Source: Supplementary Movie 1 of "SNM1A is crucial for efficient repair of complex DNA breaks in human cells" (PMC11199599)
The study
The authors disrupt SNM1A in human cell lines, expose cells to DNA-damaging agents or a 405 nm laser, and ask what SNM1A does at DNA breaks with chemically modified ends. Three motifs of the protein are tested by mutation: PBZ (poly-ADP-ribose binding), UBZ (ubiquitin binding) and PIP box (PCNA binding).

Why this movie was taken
It compares wild-type EGFP-SNM1A with forms mutated in these motifs, singly or in combination, in living U2OS cells. Green is EGFP-SNM1A. There are six panels; none is labelled, so which form is in which panel is not known. The supplement also mentions RFP-PCNA, but only green is seen in the frames checked. Confocal, one frame every 15 s, clock in min:s from -01:00 to 18:45; the laser is fired after the fifth frame (about 00:00) in a strip 1 µm wide within the nucleus. Scale bar length is not stated for the movie (10 µm in the related figure).

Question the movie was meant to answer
Does the distribution of EGFP-SNM1A change after laser damage, where and when, and does this differ between panels?

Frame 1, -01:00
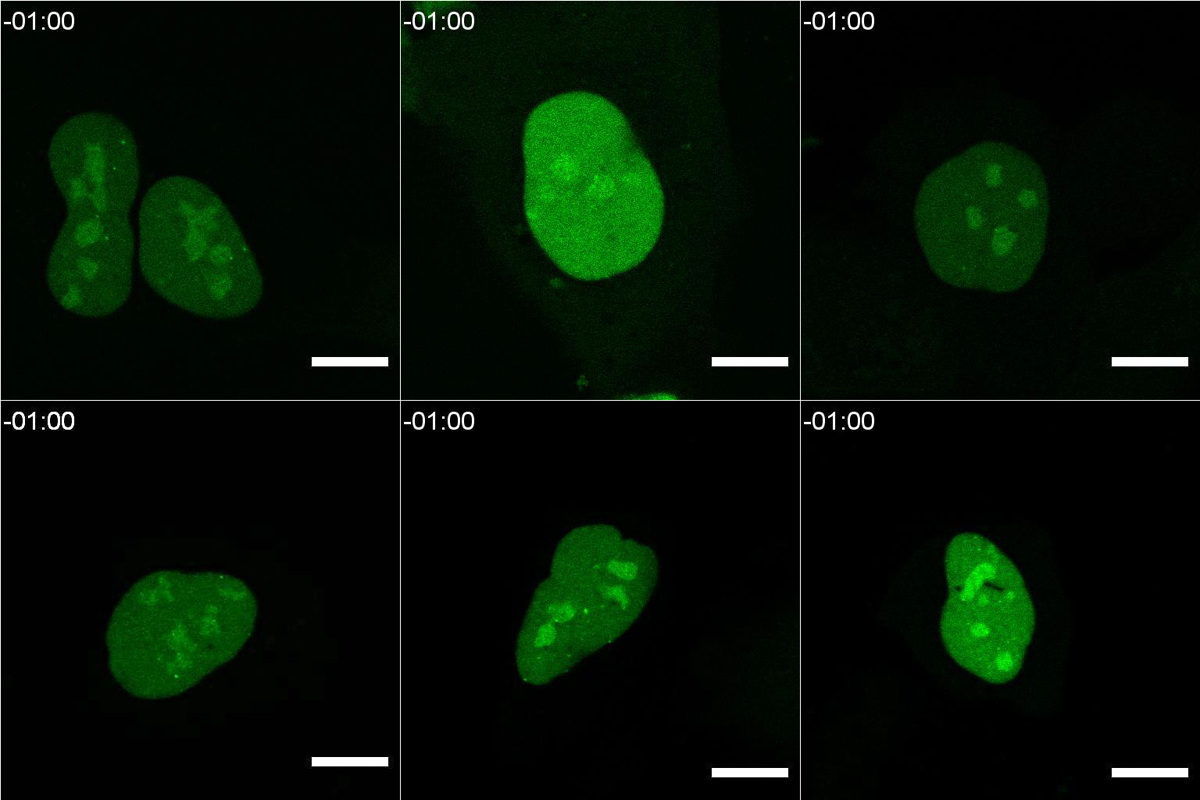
SNM1A is a 5′-to-3′ exonuclease, known from other work for digesting past damaged nucleotides, notably during repair of DNA interstrand crosslinks. It must find its substrate within chromatin, and three motifs could guide it: PBZ reads the poly-ADP-ribose that PARP enzymes build at breaks within seconds, UBZ binds ubiquitin on modified proteins, and the PIP box docks onto the PCNA clamp. The 405 nm laser will create a dense mix of lesions, including strand breaks, along one strip of each targeted nucleus. Losing a motif that matters should weaken, delay or shorten any accumulation there.

One minute before damage, EGFP-SNM1A is already nuclear in all six panels, so the mutations tested do not abolish nuclear localisation. It spreads through the nucleoplasm and concentrates in several irregular bodies, probably nucleoli. Sparse small puncta in some nuclei could be replication or spontaneous repair sites, but no marker identifies them. No nucleus has a stripe, so this is the baseline pool available for recruitment. The top middle nucleus is much brighter, with weaker nucleolar contrast and faint cytoplasmic signal, probably reflecting higher expression; each nucleus is therefore best compared with its own starting state.

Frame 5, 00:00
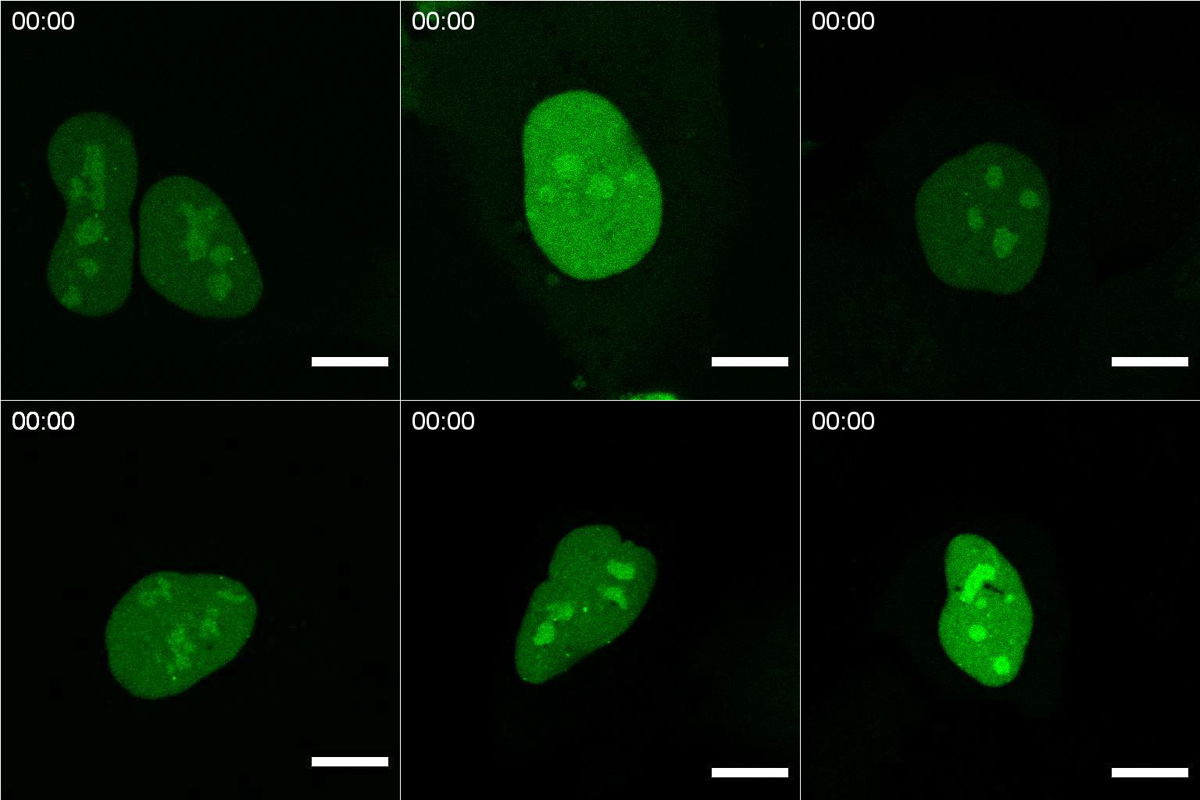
EGFP-SNM1A holds a steady distribution through the minute before damage: no nucleus in any panel has a stripe at 00:00. This is the fifth frame, so the laser fires just after it, and the absence of a stripe says nothing yet about any mutant. The nucleolus-like bodies keep their places and shapes, and the nucleoplasmic pool stays broadly even. Steady bodies do not mean fixed molecules, since SNM1A may be exchanging constantly between bodies and nucleoplasm, which only photobleaching would reveal.

Small puncta come and go between frames in several nuclei, probably as they shift through the thin optical section, so they do not indicate a response to damage. The bottom right nucleus already has a narrow cleft lacking SNM1A, perhaps an envelope fold, which should not later be mistaken for the laser track. Imaging alone has therefore not provoked visible recruitment, so a new line appearing after this point can be attributed to the 405 nm damage.

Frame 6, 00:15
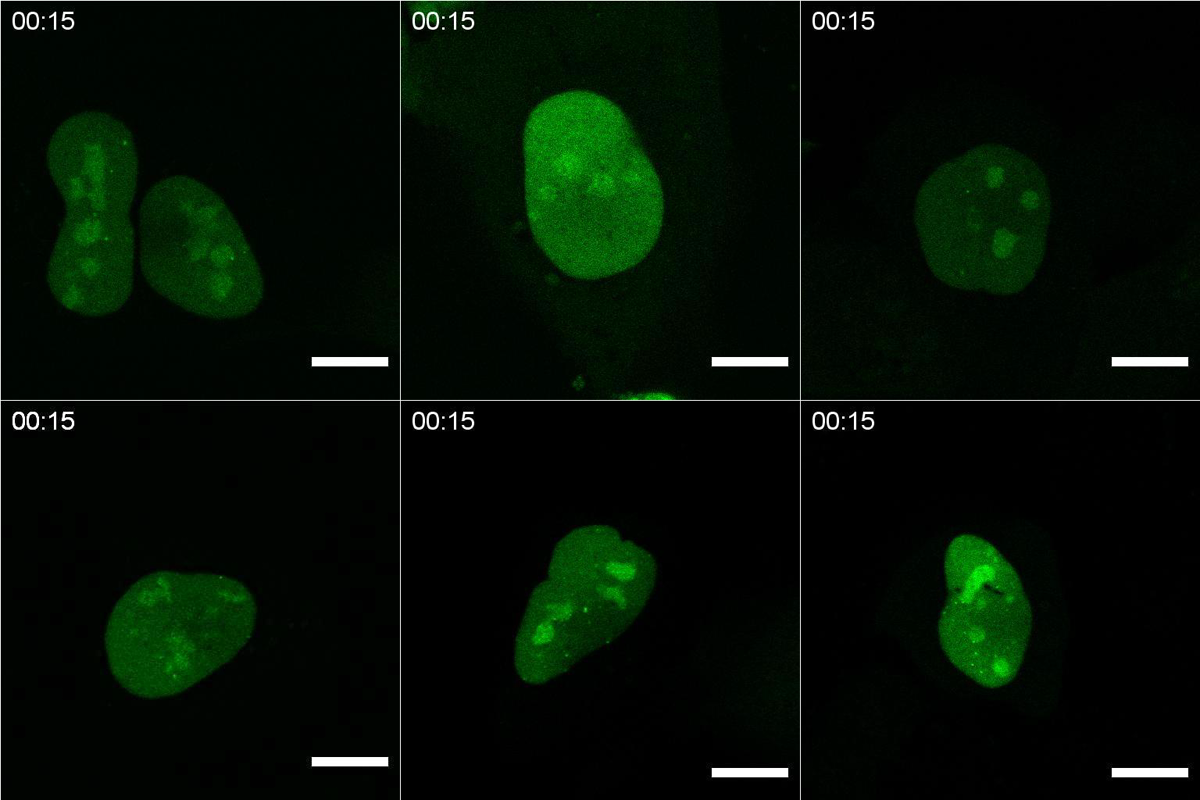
The laser's first visible effect is loss of EGFP-SNM1A signal rather than accumulation: no nucleus yet shows a bright stripe. Every panel has one struck nucleus, which loses about a fifth to a quarter of its total signal. The dumbbell-shaped neighbour in the top left panel loses almost none, so it was not targeted. The loss is deepest around the strip, falling to roughly half the starting level, in the nucleoplasm as well as in bodies; in the top right nucleus one of four bodies almost disappears. In the bottom middle nucleus the loss falls mainly in nucleoplasm, below its bodies. Bleaching of EGFP by the 405 nm laser is the likeliest cause, and it shows that all six panels were hit.

The bleach offers a crude test of mobility. The nucleoplasm is shaded over several micrometres instead of carrying a sharp track, so bleached and intact SNM1A have begun to mix but have not yet evened out. Struck bodies are darker than the nucleoplasm beside them when compared with their own starting levels, hinting at slower exchange there.

PARP builds poly-ADP-ribose within seconds in other studies, but bleaching could mask early SNM1A binding. The missing stripe therefore does not yet separate slow from failed recruitment.

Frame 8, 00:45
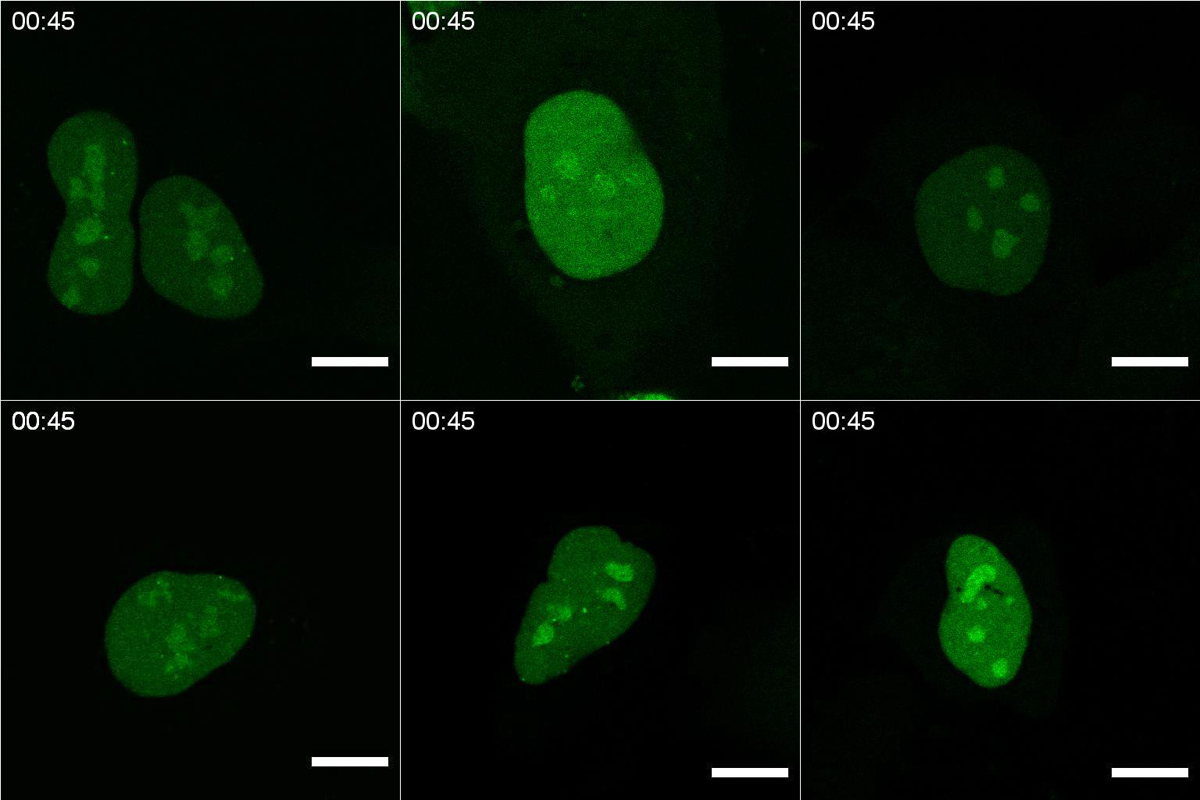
EGFP-SNM1A redistributes through each struck nucleus and refills what the laser dimmed. The shaded nucleoplasm is much flatter at 00:30 and nearly even by 00:45, and the nearly lost body in the top right nucleus is partly back at 00:30 and clear by 00:45. The nuclear total does not recover over this time, staying about a fifth to a quarter below its starting level. The missing signal is thus mostly bleached for good, and the refilling is intact SNM1A moving in from the rest of the nucleus. SNM1A therefore exchanges over tens of seconds in both nucleoplasm and bodies, probably slowed by brief binding as it diffuses.

Recruitment begins to show in the top middle nucleus. A thin, broken line appears below its bodies at 00:45, about a tenth brighter than the nucleoplasm on either side and well above the pre-laser variation. SNM1A is thus probably binding along the track within the first minute, although the line still needs to persist. The right-hand nucleus of the top left panel gives at most a hint at its darkened region. The other four nuclei have no stripe, so their panels cannot yet be ranked.

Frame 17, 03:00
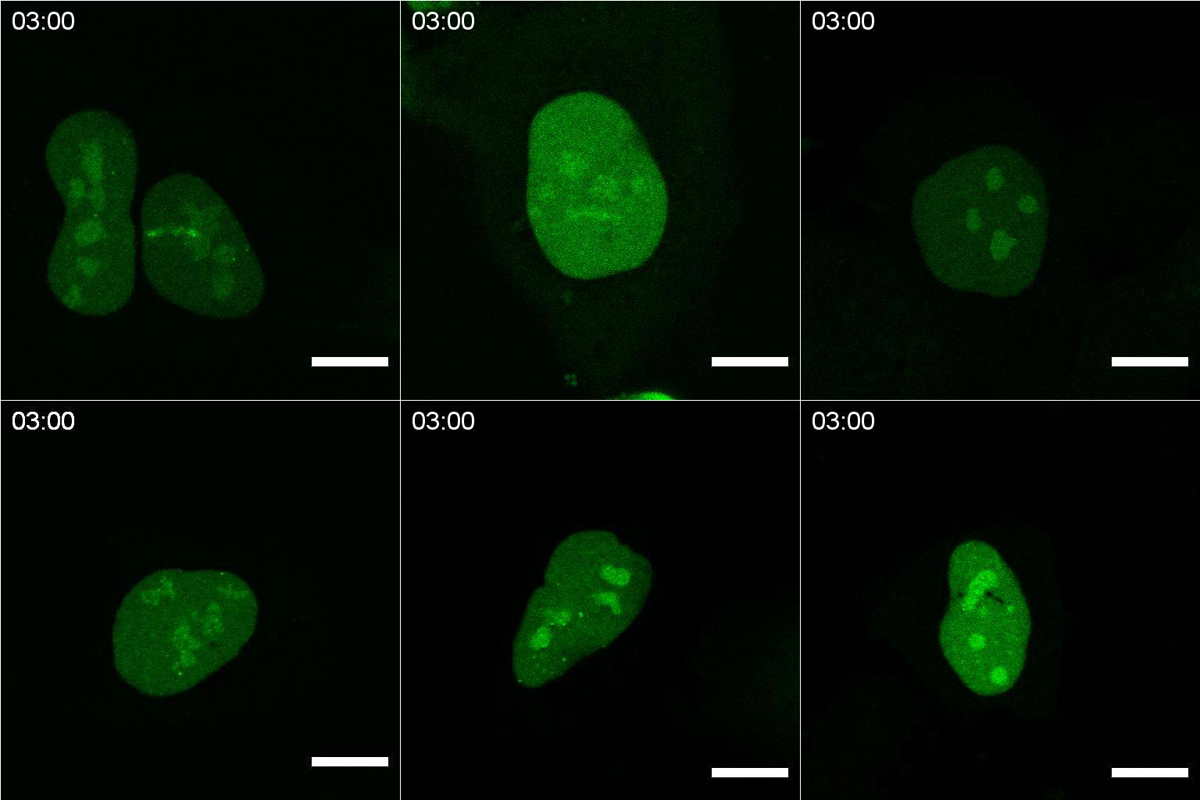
EGFP-SNM1A is now accumulating on the laser-damaged chromatin in two nuclei. In the right-hand nucleus of the top left panel, a thin line emerges by 01:00 and strengthens to 03:00, running from the nuclear edge to the bodies that darkened after the laser. Its unbleached, dumbbell-shaped neighbour gains no line and acts as an undamaged control. In the top middle nucleus the line becomes unmistakable, reaching about a fifth above the flanking nucleoplasm by 01:15 and levelling off by 02:15-03:00. It rises earlier than the top left stripe. If the panels share display settings, the two lines carry similar extra signal at 03:00, so the top middle line looks faint mainly because its free pool is so bright.

This build-up over minutes is slower than the PAR burst known from other work. PCNA arrives more slowly, peaking 4-6 minutes after laser damage in other studies (PMC6284507), so PCNA loading or ubiquitin signalling may be needed for retention, although early bleaching could hide faster binding.

The other four nuclei show no stripe. All were bleached by the pulse, so a missed hit is unlikely; weakened recruitment by motif loss is plausible, but delay remains possible.

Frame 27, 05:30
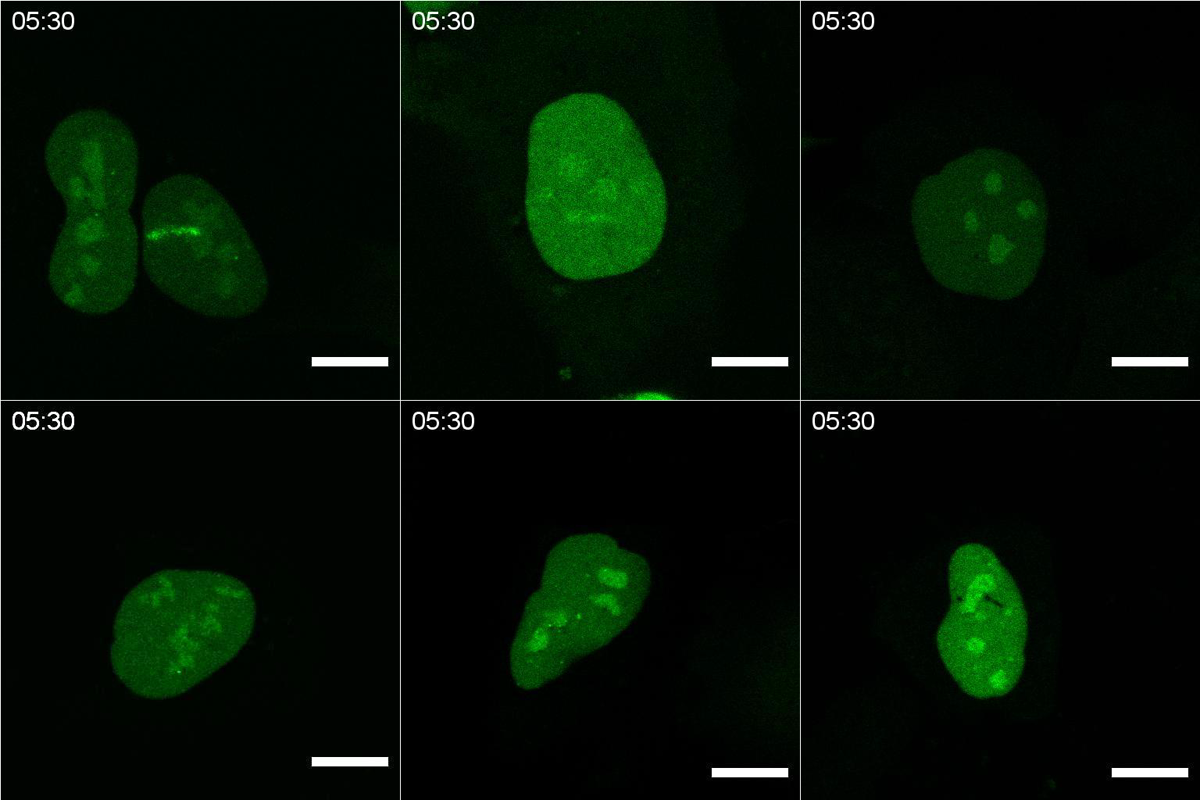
SNM1A keeps loading onto the damaged chromatin for more than five minutes after the laser, so binding still outpaces release. In the right-hand nucleus of the top left panel, the broken line of 03:00 fills in to a nearly continuous stripe and gains roughly two-thirds more signal by 05:30. It strengthens without spreading sideways, which suggests binding confined to the lesions rather than to a wide flanking domain.

The nucleoplasm and nucleolus-like bodies of that nucleus dim slightly meanwhile, whereas the unstriped neighbour in the same field keeps its overall brightness. The stripe is therefore probably drawing on the exchanging nuclear pool. It holds only about a twentieth of the nuclear signal, so it need not drain any one compartment.

In other work, laser-induced PAR is transient whereas PCNA arrives over minutes and stays (PMC6284507), so continued growth favours additional retention signals. The top middle nucleus behaves differently: its line has stopped gaining and begins to weaken slightly, so binding and release there are already near balance. The other four still lack a stripe, making a short delay less likely and impaired recruitment more so; the bottom right cleft predates damage and remains unrelated.

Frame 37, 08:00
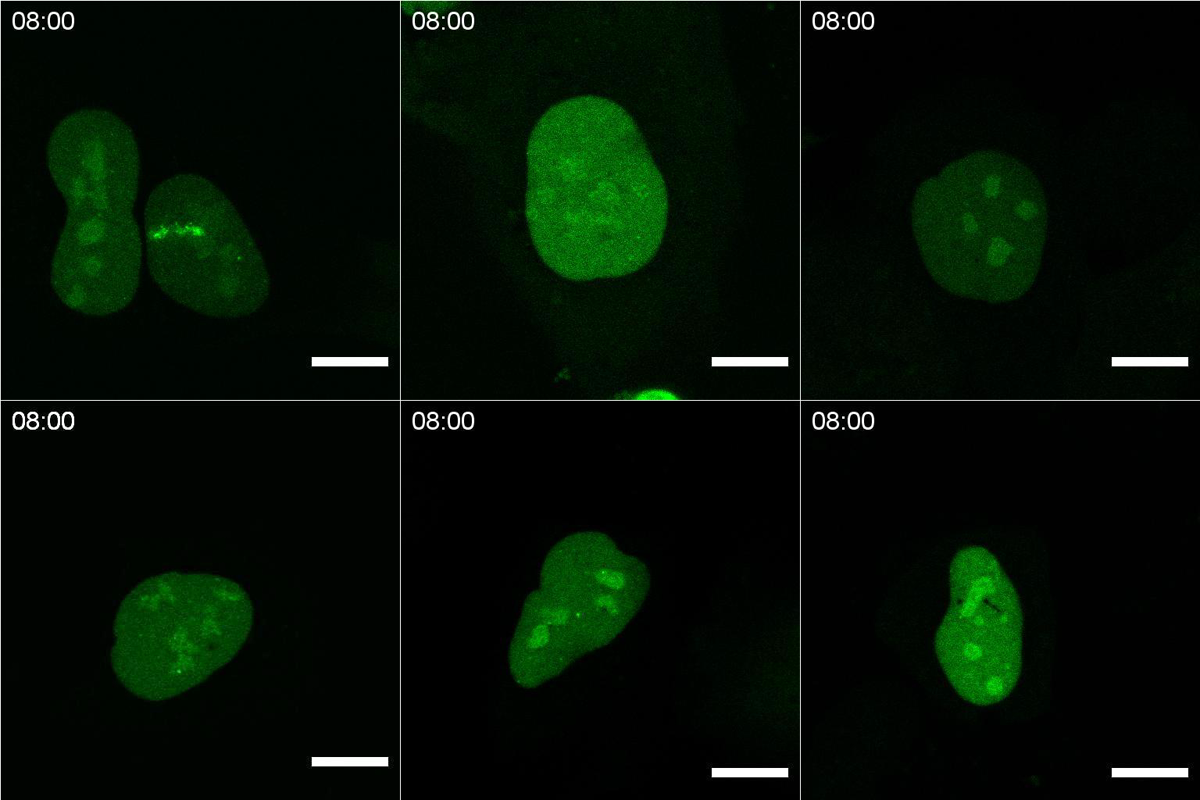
SNM1A is still accumulating on the damaged chromatin at eight minutes. In the right-hand nucleus of the top left panel, the stripe gains about another fifth from 05:30, within the same track about a micrometre wide. It consists of two bright stretches with a weaker one between them, an unevenness present since the line first appeared, and each stretch carries brighter clumps. SNM1A is probably concentrating where lesions are densest or slow to repair, and uneven laser dose or local chromatin packing could contribute. A few small puncta also appear beside the track, perhaps SNM1A on nearby lesions or on displaced damaged chromatin.

The bodies of this nucleus continue to fade and its nucleoplasm stays slightly depleted, while the unstriped neighbour keeps its overall brightness. This fits a pool being drawn towards the stripe.

The top middle nucleus keeps its line at 08:00, but the extra signal is down by about a fifth from its peak while the pool around it holds. Release is thus slightly outpacing binding there, as expected if this form is recruited but less well retained.

The other four nuclei still have no stripe, making impaired recruitment likelier than delay, and their bodies persist.

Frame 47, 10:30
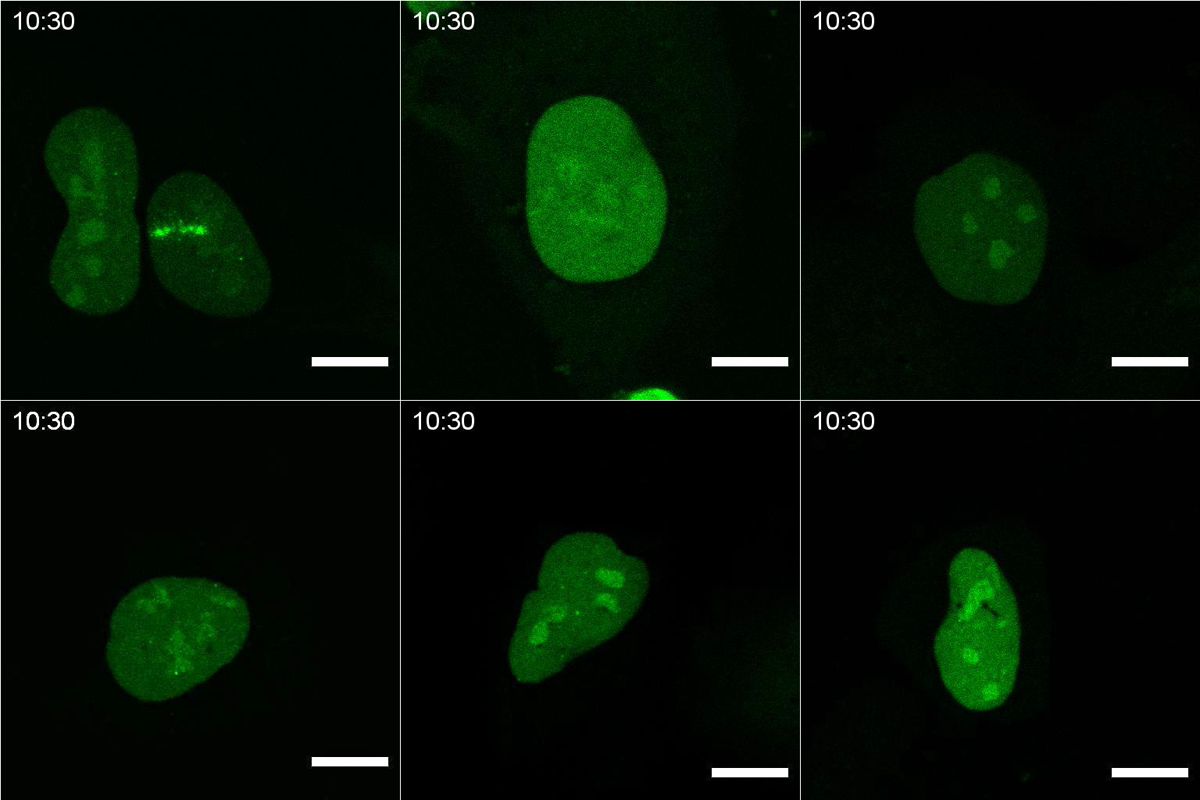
SNM1A holds on the damaged chromatin past ten minutes, with binding and release now closer to balance. In the right-hand nucleus of the top left panel, the clumped stripe still gains about a tenth to an eighth from 08:00, much less than in earlier intervals. The stretch nearer the nuclear edge gains most and almost matches the inner stretch, while the gap between them stays weaker. The core of the track has not widened, although fine puncta now scatter along both sides of it. Slowing gain could mean that binding sites are filling or that the free pool is running down; the nucleoplasm and bodies of this nucleus have both dimmed while the neighbour's overall brightness is steady. SNM1A could still be exchanging at each lesion.

The top middle nucleus still has its line below the bodies at 10:30, with the extra signal down by nearly a third from its peak. That form seems to bind early and then leave slowly, although its abundant free pool lowers the contrast.

The other four nuclei remain without a stripe, and their bodies largely persist. A delay of ten minutes is increasingly unlikely, so motif loss probably impairs stable accumulation there, but the panels' identities remain unknown.

